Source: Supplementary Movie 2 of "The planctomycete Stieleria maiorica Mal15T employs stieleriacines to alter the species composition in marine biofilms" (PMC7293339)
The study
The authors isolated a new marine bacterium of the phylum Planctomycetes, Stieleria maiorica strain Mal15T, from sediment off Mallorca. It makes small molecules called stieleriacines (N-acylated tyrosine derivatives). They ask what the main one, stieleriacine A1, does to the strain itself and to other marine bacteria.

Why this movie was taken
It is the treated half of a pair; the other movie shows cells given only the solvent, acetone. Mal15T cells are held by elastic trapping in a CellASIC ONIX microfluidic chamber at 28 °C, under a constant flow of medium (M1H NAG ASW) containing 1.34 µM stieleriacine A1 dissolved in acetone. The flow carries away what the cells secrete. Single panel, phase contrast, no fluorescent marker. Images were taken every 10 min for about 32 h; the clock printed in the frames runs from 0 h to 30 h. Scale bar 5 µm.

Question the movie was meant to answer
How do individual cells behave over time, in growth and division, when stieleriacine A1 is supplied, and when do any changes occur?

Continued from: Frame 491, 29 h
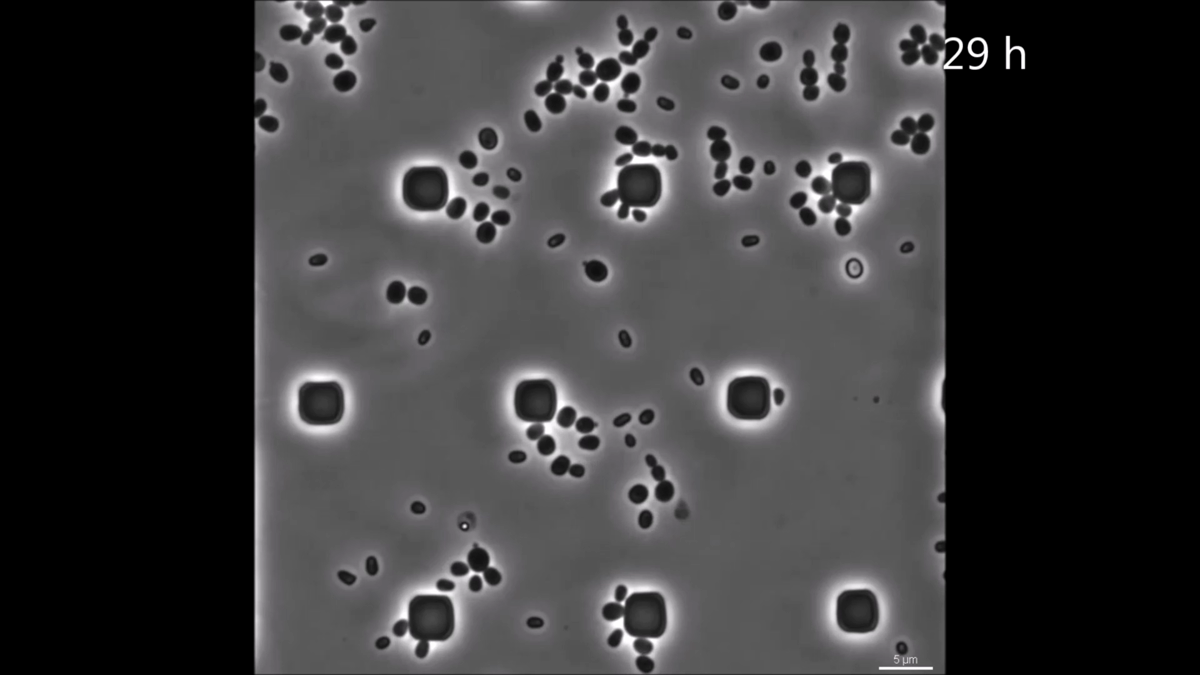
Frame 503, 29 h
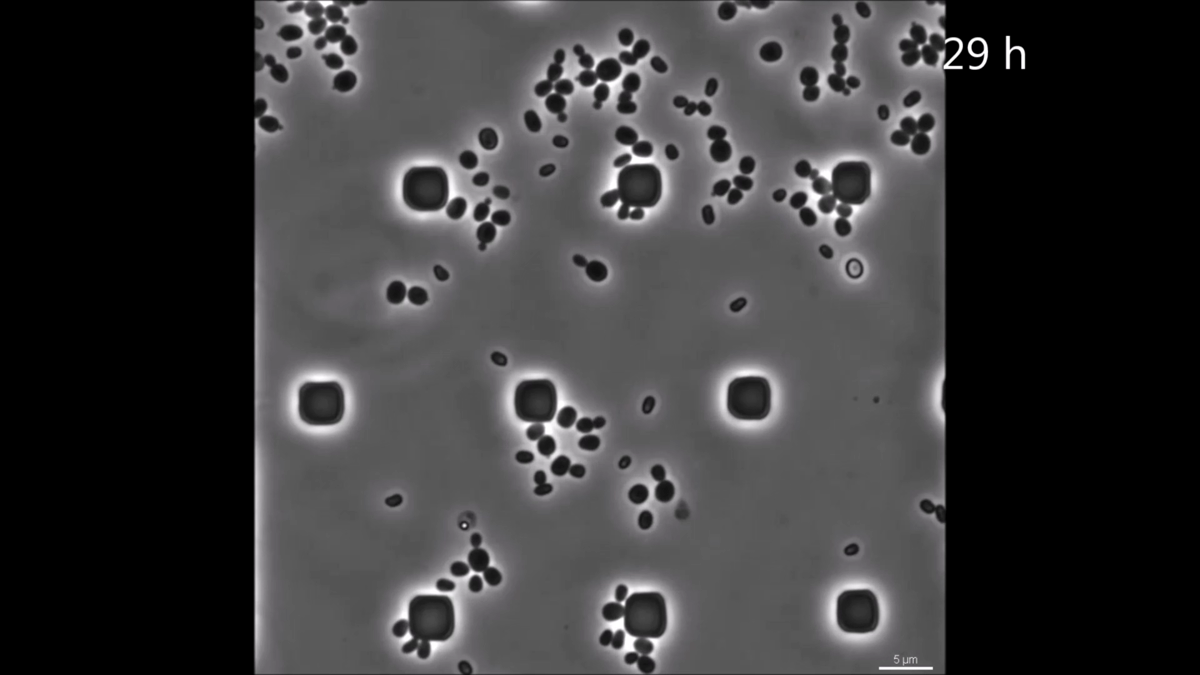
Bud outgrowth now leads in mothers that had just restarted. The solitary mother between the post rows pushes her pinpoint out into a slender bud on a narrow neck, still attached. The large lower-left mother and a central-cluster cell likewise turn pinpoints into distinct buds. New knobs arise beneath the upper-left post cluster and beside the upper-right post, so stieleriacine A1 is still not preventing initiation. The left-hand pair and the separate four-cell cluster at the right edge remain bare, probably between buds.

The cell at the end of the upper central chain sheds its filled bud abruptly; a small cell then stays nearby, probably that daughter.

Several settlement attempts fail: the cell on the middle-row post leaves early, as does one under the upper central post, where another lodges by the end. Four small cells also meet above the central column with no preceding knobs, so this is an encounter, not division. One ghost-like cell is still bright and unchanged; the other, long since dark, has never budded. I see no cell burst.

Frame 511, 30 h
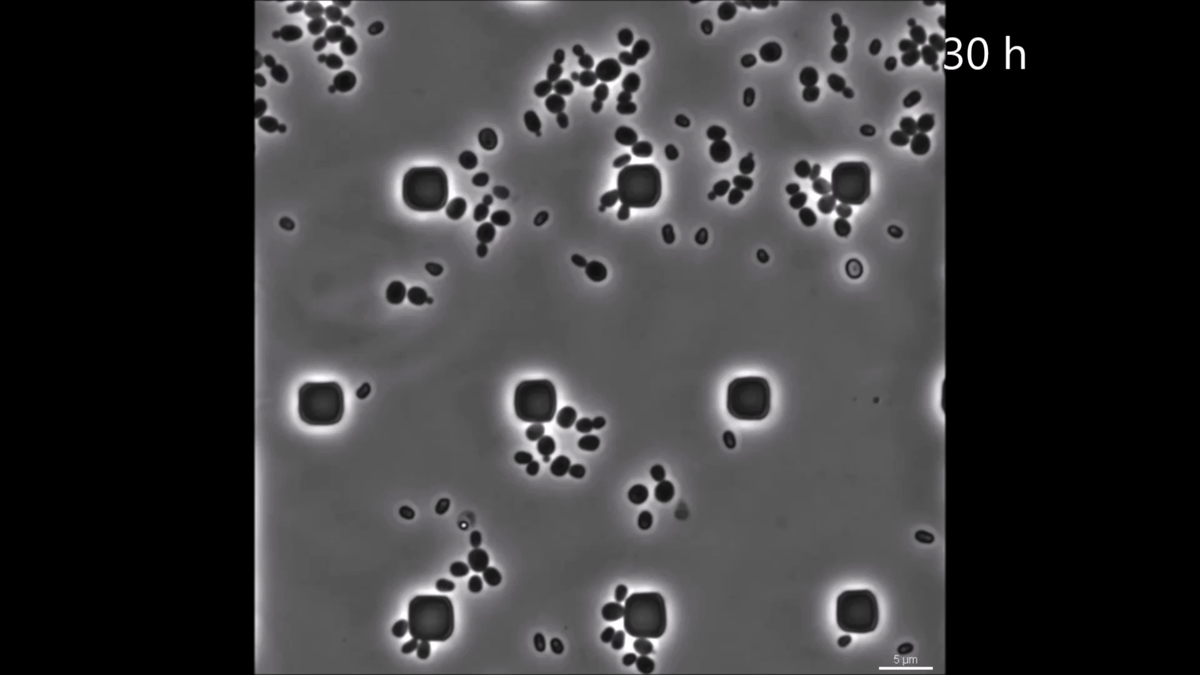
The settled daughter of the left-hand pair starts her fourth bud: a knob appears at her free end at about 29.8 h and enlarges slightly by 30 h. With starts near 17.4, 21.5, 25.6 and now 29.8 h, her cycle stays at 4.1–4.3 h, so stieleriacine A1 causes no progressive slowdown here. Her neighbouring mother remains bare, and points only just appear on two of the four right-hand cluster cells in the last image.

Knobs also emerge on a settled cell at the upper central post, two cells in the group to its right, and the central cluster, so settled cells are still budding. The solitary mother keeps her slender bud; a small visitor touches her opposite pole and leaves.

The last bright ghost-like cell, below the upper-right post, abruptly loses brightness at about 29.9 h, just as the other did near 15 h. Since that one never budded afterwards, this more likely reports envelope failure than revival.

The four small cells above the central column disperse, confirming an encounter, while one lodges at the lower-right post. To the end, firmly held cells bud repeatedly while free cells roam. Only the acetone movie can show whether stieleriacine A1 altered the initial lag or budding rate.

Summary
Trapped *Stieleria maiorica* cells multiply by polar budding, with a firmly held mother repeatedly releasing a smaller daughter. The founders darkened and grew through a long lag, from about 1.9 µm² to 2.7–3.3 µm² in those followed. The first bud appeared at clock 5.4 h and budding was widespread by 7–8 h. (The clock jumps to 1 h after the first image, so elapsed times are about 1 h shorter.) Mothers then cycled about every 4 h, at most 4.8 h: a bare pause of 2–2.9 h, then 1.5–2.5 h carrying a bud and an abrupt release. Their own size stayed nearly constant to 30 h. Many daughters roamed, touched cells or posts and left. Others settled, matured for about 4–7 h and budded, the first at about 15 h. The population branched from 23 cells to roughly 140 by 30 h, counting attached buds, without synchrony.

A few founders followed another path. Two bright, ghost-like cells abruptly lost brightness, near 15 h and at the very end. The first then darkened, shrank by about a quarter and never budded. A left-edge founder darkened suddenly at 9.5 h, greyed over many hours and was displaced. These are probably slow deaths rather than bursts.

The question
Cells given 1.34 µM stieleriacine A1 grow, bud repeatedly and release daughters that reproduce, with no general arrest or slowing. One settled daughter began buds near 17.4, 21.5, 25.6 and 29.8 h. Compared with the acetone movie on the same clock, the first visible bud came earlier: median 7.5 h in 15 treated founders, against 8.4 h in 13 controls. Control mothers also cycled at about 4 h, so any effect lies mainly in the lag. By clock 30 h the treated field held roughly 140 cells and the control about 100, from similar starts. The distributions overlap and the difference is not significant for these few cells (P = 0.19), with one chamber each. The direction agrees with a reported shortening of this strain's lag by stieleriacines (PMC12479983). Replicates are needed.

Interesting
1. Bud release may be a checkpoint separate from growth. The solitary mother's bud reached nearly full length about 1 h after appearing, then stayed attached for about 50 min before leaving abruptly. Chromosome delivery or neck closure could set the timing. I am fairly sure of the delay, but the mechanism is a guess. DNA and membrane dyes with one-minute imaging would test it.

2. Bright cells can darken suddenly without resuming growth. An acetone-treated cell also darkened and later greyed, so this is not specific to stieleriacine A1. I am sure of the optical change and moderately sure that it marks envelope failure. A membrane-integrity dye would decide.

3. Growth and budding can come apart. A pale-centred founder near the upper-left post grew from about 2.0 to 2.6 µm² by 10 h, then stopped and never budded, although other pale-centred cells did. It may be dormant or damaged. Viability and membrane-potential dyes, then fresh medium without stieleriacine A1, would help.

